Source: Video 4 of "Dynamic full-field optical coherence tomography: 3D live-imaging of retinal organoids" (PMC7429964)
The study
The authors use dynamic full-field optical coherence tomography (D-FFOCT) to image living retinal organoids grown from human induced pluripotent stem cells, without dyes. It records small fluctuations in back-scattered light caused by motion inside cells.

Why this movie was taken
To put two separately recorded, untreated organoids side by side, processed with the same colour scheme. Left: day 28 of differentiation (D28). Right: D29. Each is one optical plane (about 50 µm deep for D28; D29 depth not given). Colour is computed, not a stain: hue is mean fluctuation frequency, blue (slow) through green to red (fast); brightness is fluctuation amplitude; saturation is higher for a narrower frequency range, so noise looks dull. The source recordings have 1 min resolution over about 3 h; the printed clock runs from 0 to 175 min. Scale bars 50 µm, one per panel.

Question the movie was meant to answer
How do the colours and structures in the two organoids compare, and what happens to them over time?

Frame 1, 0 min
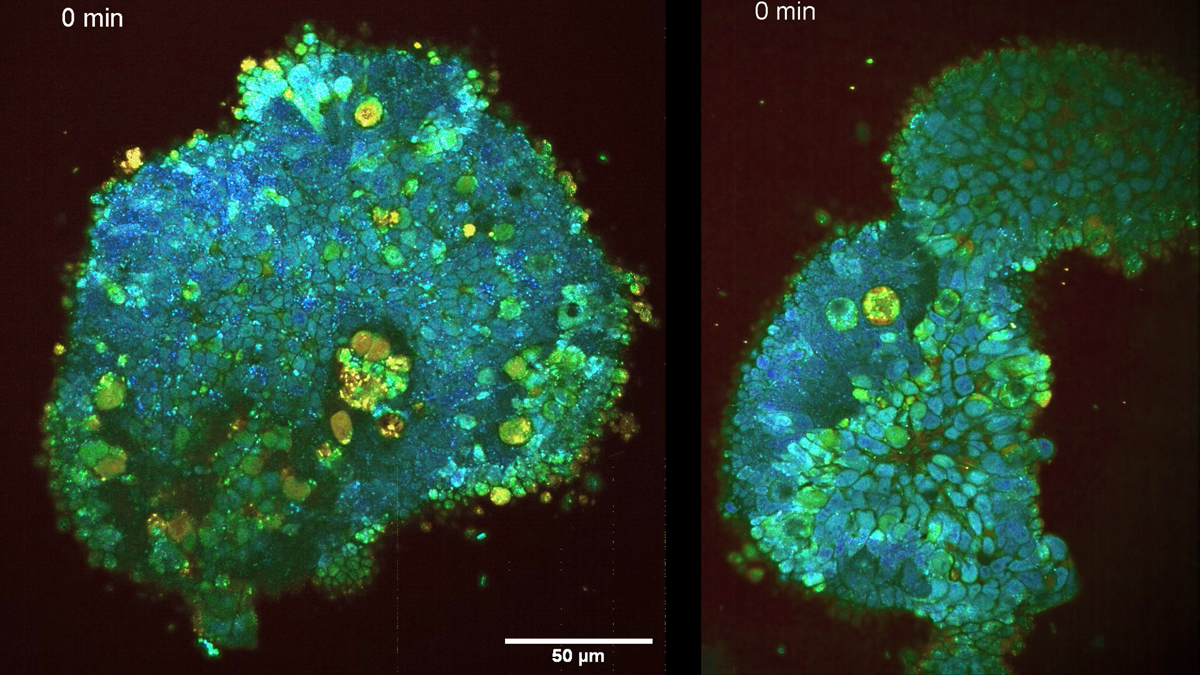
Two living retinal organoids, at D28 and D29, are being compared. At this age such tissue is known to hold mostly dividing retinal progenitors in a neuroepithelium, with the first neurons emerging. Nothing is stained: contrast comes from mitochondria, vesicles and other scatterers moved by motors, cytoskeleton and diffusion, so the map reports how fast and how strongly each cell's contents move. The movie asks whether these motion states and the tissue layout hold over three hours.

The D28 organoid is mostly a compact sheet of small, closely fitted cells with slow internal motion, sprinkled with bright, slow puncta, probably organelles. Scattered through it are rounded cells with faster motion. An inner cavity holds a cluster of swollen, grainy, fast-fluctuating bodies, probably dying cells or their debris, though motion alone cannot prove death. Similar round bodies fringe the surface, perhaps being shed.

The D29 organoid is more clearly regionalised. Elongated profiles, probably cell bodies or nuclei, radiate around a centre, suggesting a neuroepithelial rosette; beside them lies a finer-textured, slower territory containing two large round cells. A narrow neck leads to a lobe of packed ovals with weaker signal. With one plane from each, these differences cannot be assigned to one day of age.

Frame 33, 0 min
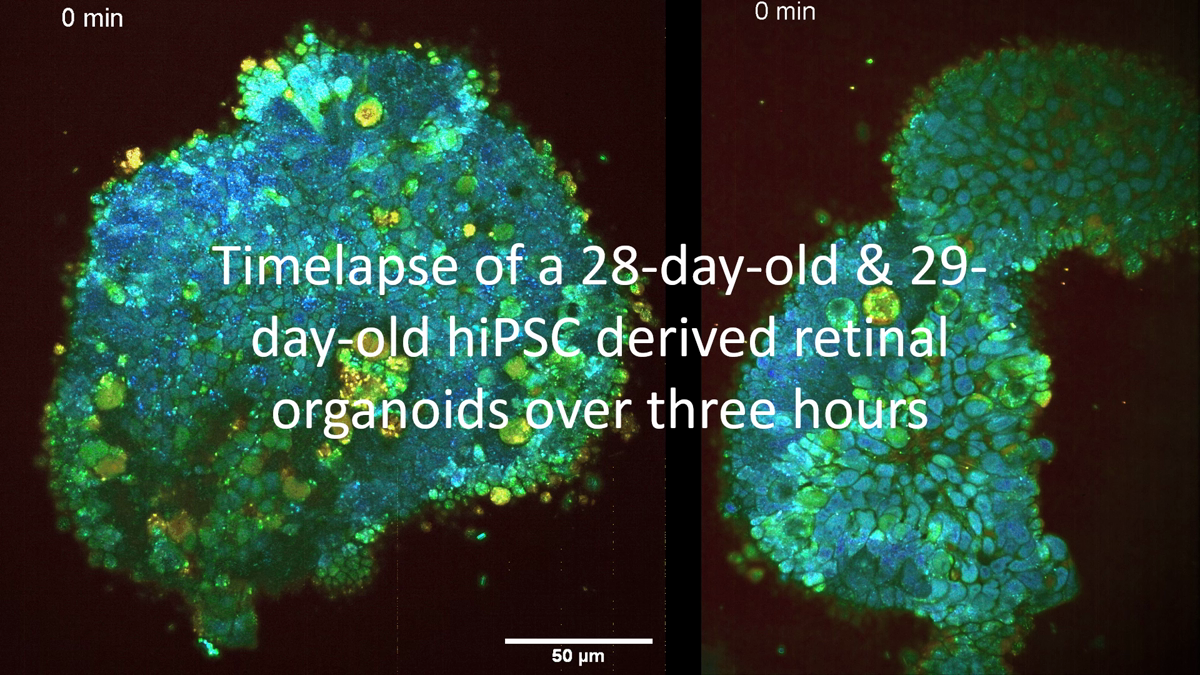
Neither organoid has changed, because no biological time has passed: both clocks stay at 0 min while a title appears over the same held image. The stillness therefore says nothing about whether the tissue is stable. The slow epithelium, the fast bodies in the D28 cavity and the probable D29 rosette are still a single starting state.

Even this held image reports motion, since each cell's frequency and amplitude come from rapid fluctuations of its organelles, far quicker than the minutes over which cells move, divide or die. A cell can thus be busy inside while staying in place. The coming three hours can test the slower level: whether the fast, rounded cells keep that state, fragment or leave, and whether the rosette-like cells keep their radial order. The title's three hours is short compared with weeks of differentiation, so changes in single cells are more likely than a change in overall tissue maturity.

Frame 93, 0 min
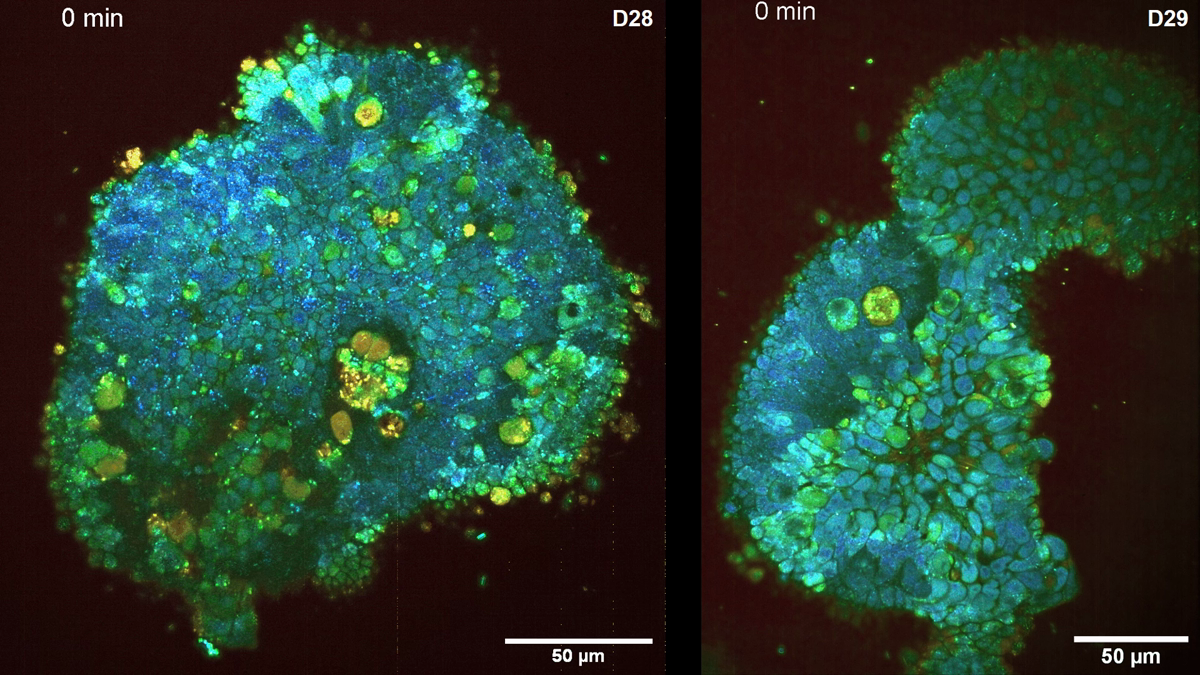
Neither organoid has changed: both clocks still read 0 min, and only the title has given way to the age labels. The unobstructed starting state does allow a fairer size comparison, because the two scale bars differ. The D29 panel is less magnified, yet its rosette-like cells look larger, so their oval profiles really are bigger, roughly 10 µm long against about 5 µm across for many D28 sheet cells. Retinal progenitors are known to be long and thin, so the D28 plane may cut them end-on and the D29 plane lengthwise; a true difference in cell size is also possible.

The two large round D29 cells, each about 15 µm wide, also differ inside. One has a quieter centre within an active rim, probably a nucleus surrounded by organelle-rich cytoplasm, as in a rounded but intact cell. Its neighbour is grainy and faster throughout, so it may be in mitosis or dying. Only its later fate could separate these.

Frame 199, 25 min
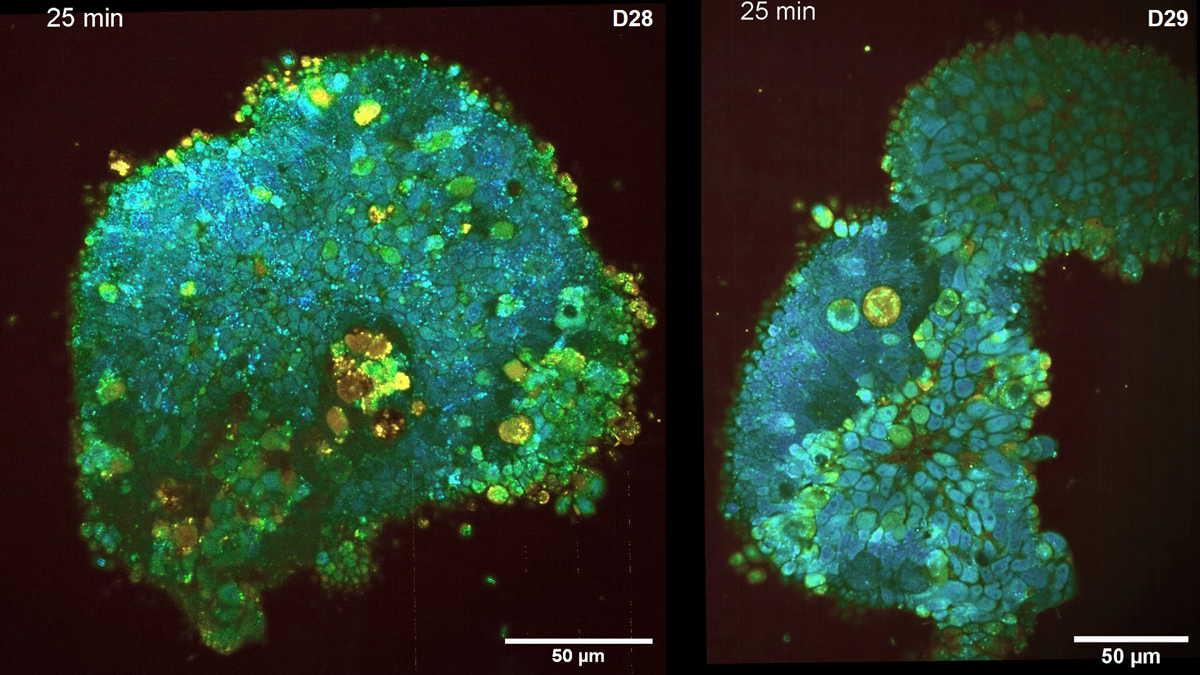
Both organoids keep their overall architecture for 25 minutes while individual cells and surface bodies change. In the D28 cavity, a smooth, fast-fluctuating round body replaces part of the grainy cluster by about 12 min and remains. Swelling of a dying cell could do this, but so could a body rolling into the plane. A rounded cell near the top loses its ringed look and becomes compact and strongly fluctuating, possibly as its contents condense.

The D28 sheet also loses some of its slowest signal, unevenly. Because its flank recedes by roughly 10 µm and the cell cluster at its top leaves view, a shift of tissue through the optical plane may explain much of this, rather than faster transport.

In D29 the rosette-like cells keep their radial order. The two large round cells also stay whole, the grainy one still faster, its neighbour now more evenly filled, so its "quiet nucleus" reading weakens. Bright oval bodies appear at the surface beside the neck from about 12 min, perhaps shed or rounding cells.

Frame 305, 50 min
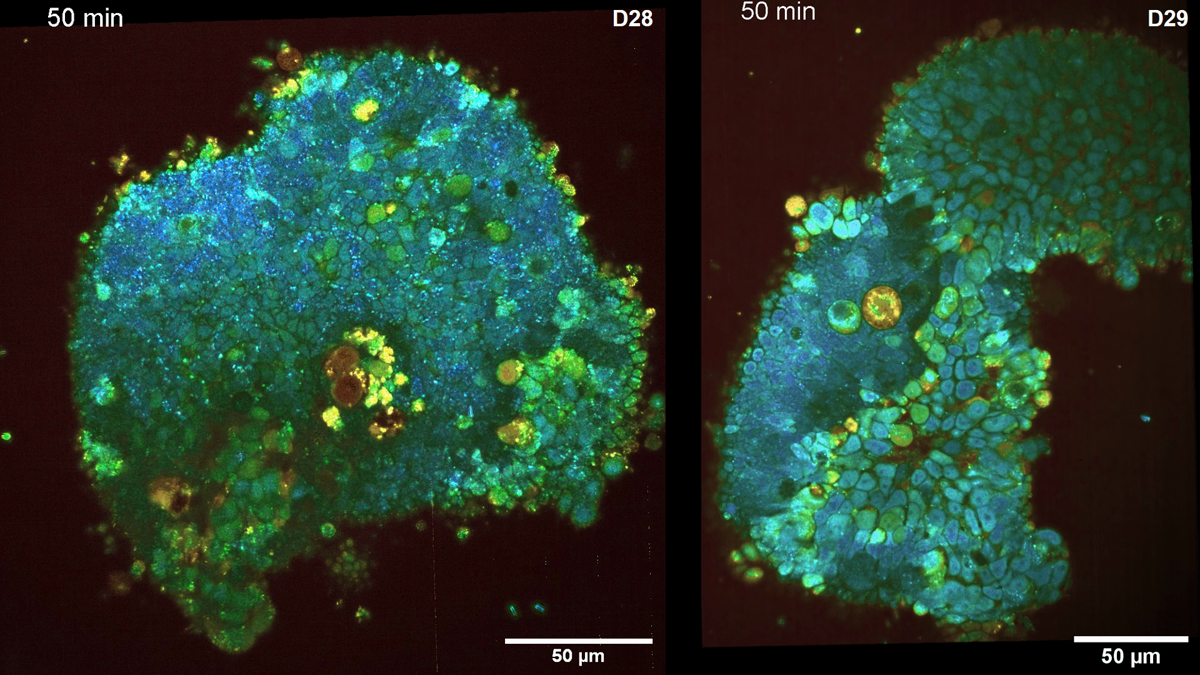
The D28 organoid keeps its central layout while its suspected dying cells change stage and its lower margin changes. Just below the cavity cluster, a smooth, swollen body becomes smaller, grainy and strongly fluctuating between about 33 and 40 min, as expected if a dying cell collapses and breaks up. Within the cluster, smooth, fast bodies persist on one side of bright, grainy fragments. In the sheet above, a grainy fast body gives way at about 37 to 43 min to a smooth, slower-moving cell with a small bright remnant beside it. Neighbouring progenitors are known to engulf dying cells, so clearance is possible, but a drift in depth could swap one cell for another.

Slow, smooth ovals now line the outer edge of the lower lobe opposite the left one, while a ball of small packed cells on the lower margin fades to a dim ghost. Both fit a local change in sectioning depth. The slow signal in the upper flank strengthens again, so its earlier loss was not lasting.

In D29 the radial pattern persists, though its profiles look rounder, perhaps cut at a different level. The outermost body beside the neck becomes round and faster, suggesting shedding. Both large cells remain whole; the slower one again shows an active rim, partly restoring the nucleus reading.

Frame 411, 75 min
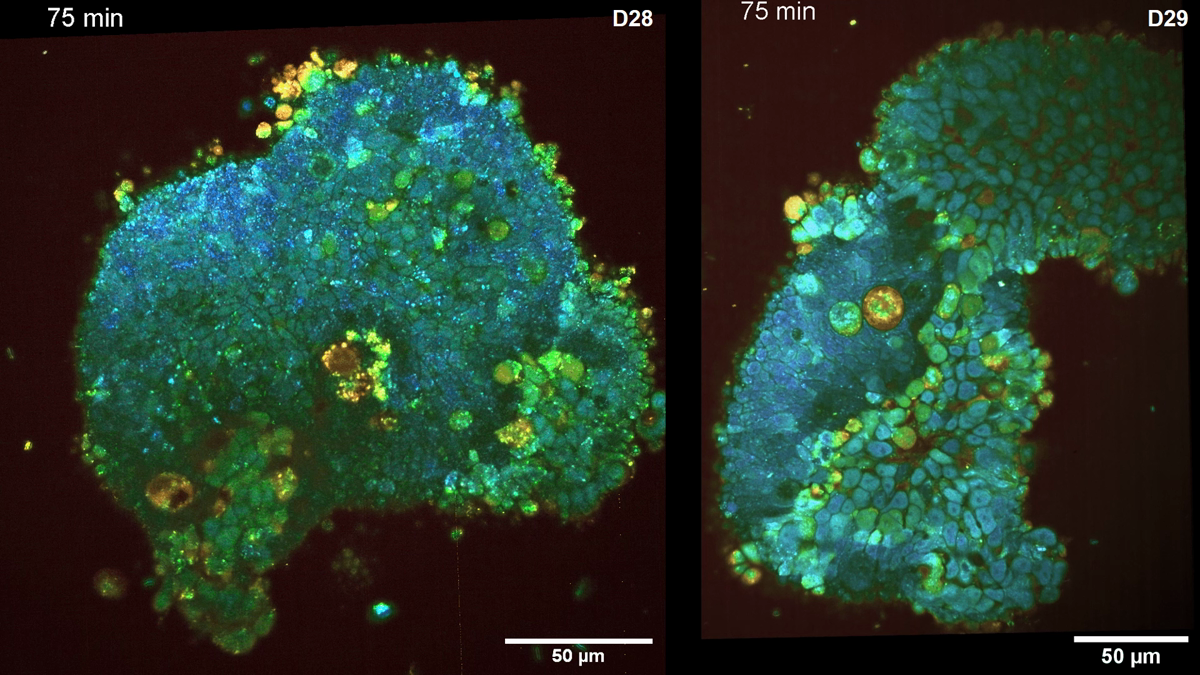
The suspected dying cells in the D28 cavity continue to break down. The lower of the two smooth, swollen bodies loses its outline at about 62 min and becomes grainy and strongly fluctuating, repeating the change made at 33 to 40 min by the body just below the cluster. That earlier body shrinks and is gone by about 62 min, as debris would be when dispersing, though it could also leave the plane. In the sheet above, the smooth cell with a bright remnant splits into grainy pieces by 75 min, which weakens the earlier idea that it was clearing a neighbour. The compact, bright cell near the top fades from about 58 min and is lost; the authors label its region "Death of cells" in their companion recording of this organoid.

Round, fast bodies collect at the upper surface notch, mostly after 58 min, fitting shedding, although loose bodies may also drift in. Slow, packed ovals now occupy much of the outer part of the lobe beside the lower border, probably a deeper cell layer entering the plane, since three hours is short for differentiation. The central sheet keeps its packing.

In D29 the radial order holds. The slower large cell loses its active rim and becomes grainier throughout, so its "nucleus" reading is again doubtful; neither large cell has divided or fragmented.

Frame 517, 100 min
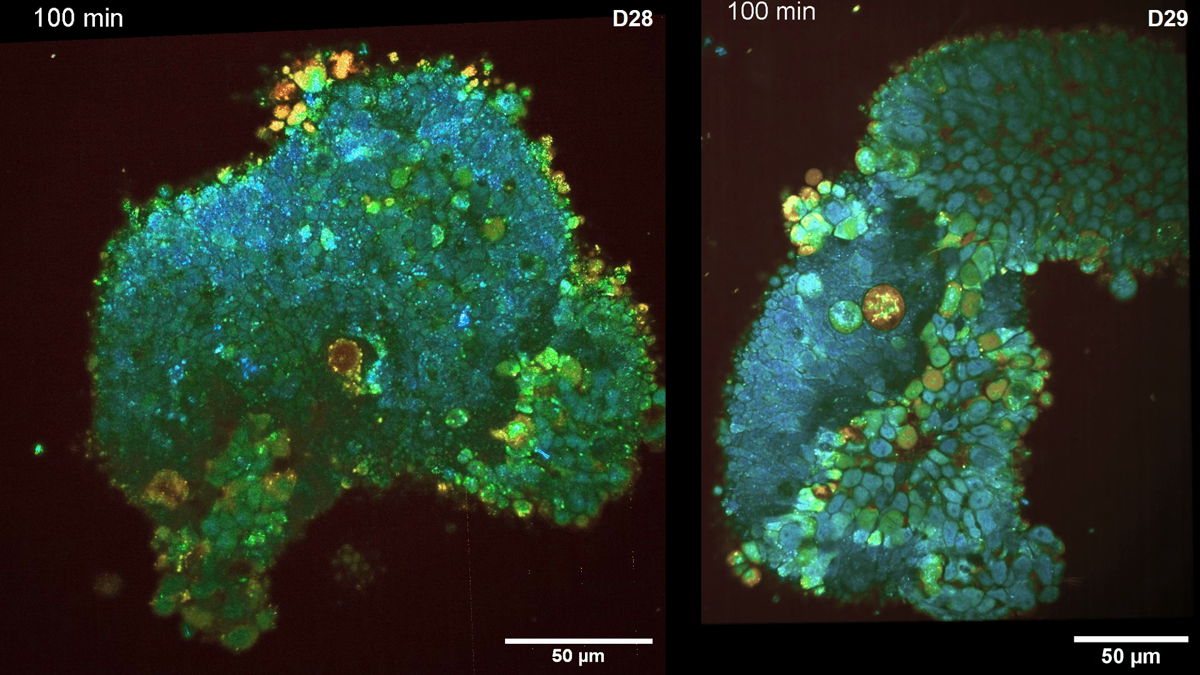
The D28 cavity is losing its debris, and what remains is changing its motion. The grainy fragments beside the large smooth body thin into a crescent against the cavity wall, and from about 87 min they shift to slower fluctuation. Debris that sticks to the lining, or is taken up by it, would move more slowly, but no engulfment is resolved. The grainy body below also shrinks. The smooth body stays whole and fast, so swelling does not lead promptly to fragmentation.

In the left lower lobe, a swollen body about 16 µm wide loses its dark hollow and becomes smaller and more irregular, suggesting another collapse. The border between the two lower lobes retreats by about 7 µm, mostly after 87 min, and the opposite lobe now consists largely of packed, slow ovals. The outline is therefore changing as well as the cavity contents.

D29 changes gradually, without a sudden step. Along the border of its fine-textured territory, a grainy cell becomes smooth, round and faster by about 95 min, the reverse of the smooth-to-grainy change in the D28 cavity, so texture alone does not fix a cell's fate. The surface cluster beside the neck gains cells. The radial order and both large cells persist, the slower one grainy throughout.

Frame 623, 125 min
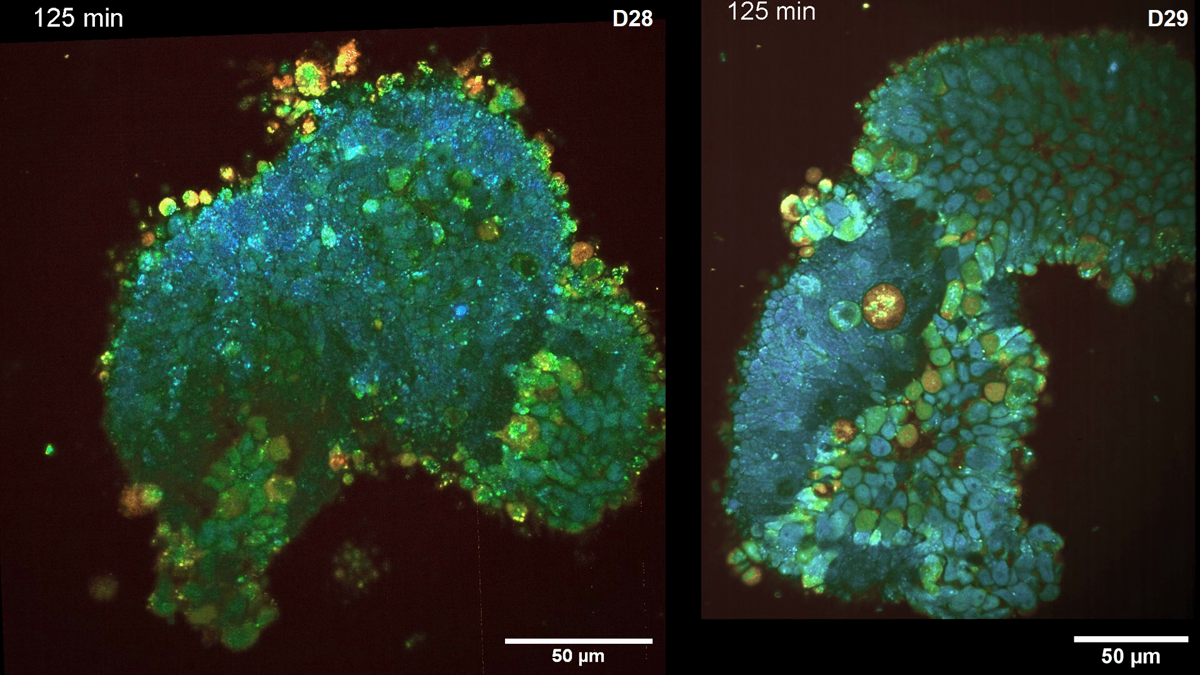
The D28 cavity closes or empties abruptly, and tissue occupies its place in this plane. Its large smooth body is intact at 110 min, loses its bright rim and shrinks to a narrow remnant within about a minute, and is gone by 113 min. The sheet around it barely changes over those minutes, and in a separate depth stack of this organoid the cavity spans several tens of micrometres, so drift beyond its end is unlikely. Sudden rupture or deflation of the body, or its being squeezed out of the plane as the cavity collapsed, fits better; the movie cannot separate these. A knot of slow and bright puncta stays at the former rim.

Round, fast bodies gather along the lower border just beneath the former cavity, and by 123 to 125 min a gap begins to open above them. Others, about 6 µm wide, line up along the upper flank from 104 to 112 min and persist, probably shed cells or large blebs. The swollen body by the left lower lobe becomes grainy and protrudes outward, as in extrusion. The left flank recedes by about 4 µm, while landmark cells in the upper sheet stay put.

D29 keeps its architecture. Its grainy large cell persists undivided, while its neighbour looks smaller and again shows a quiet centre.

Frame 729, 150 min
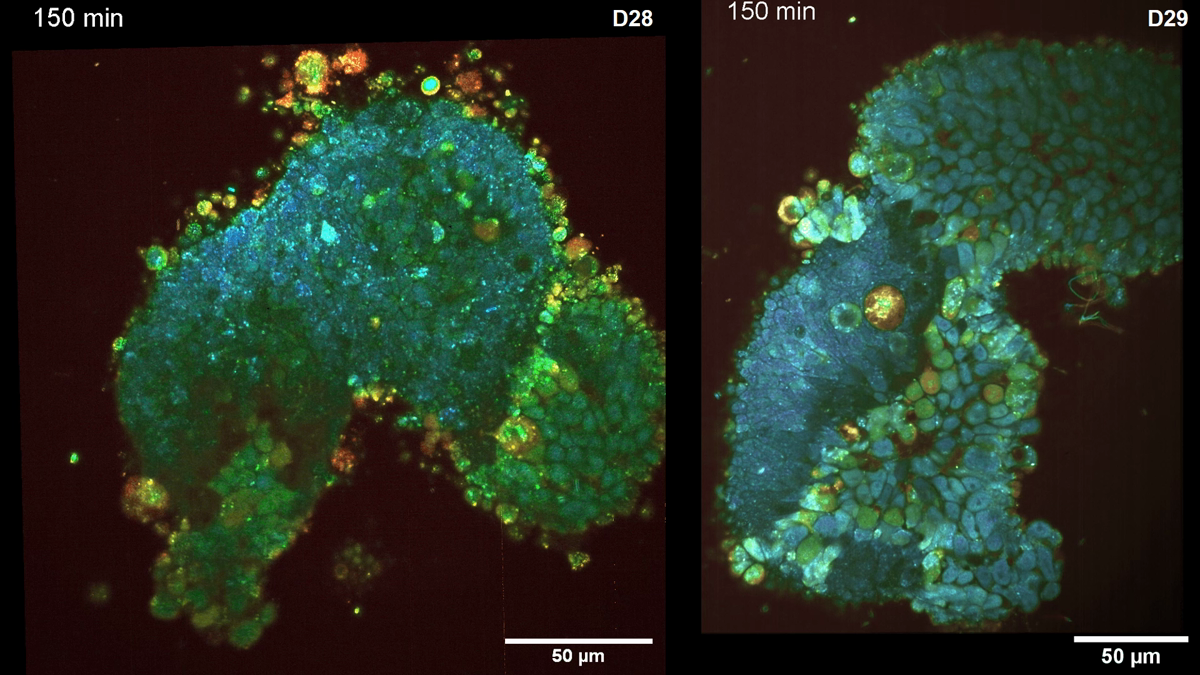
The D28 organoid opens a deep cleft between its two lower lobes. The gap that began above the row of lower-border bodies breaks through and advances by 10 to 20 µm, nearly all of it between about 125 and 140 min, and reaches the knot of remnants left at the former cavity. No plane in the upper 70 µm or so of this organoid's depth stack shows such a cleft, so a simple change of depth is unlikely. The lobes could be pulling apart where dying cells had weakened the tissue, or the organoid could be tilting. Landmark cells in the upper sheet stay in place, so the core is not reorganising.

Swelling is not a one-way step here. The irregular body at the left lobe rounds up again outside the tissue to about 16 µm, and a body on the inner edge of the opposite lobe becomes a large sphere with a granular core and fast rim. The row of bodies on the upper flank dims and thins. At the top, a body about 6 µm wide appears by 141 min and later shows a slow core within a fast rim, possibly a condensed nucleus in a dying cell.

D29 keeps both large cells undivided, but its radial order is looser than at the start, through cell rearrangement or a changed plane. Tangled filaments below its upper lobe appear only by 150 min, too abruptly for neurite growth, so loose material is likelier.

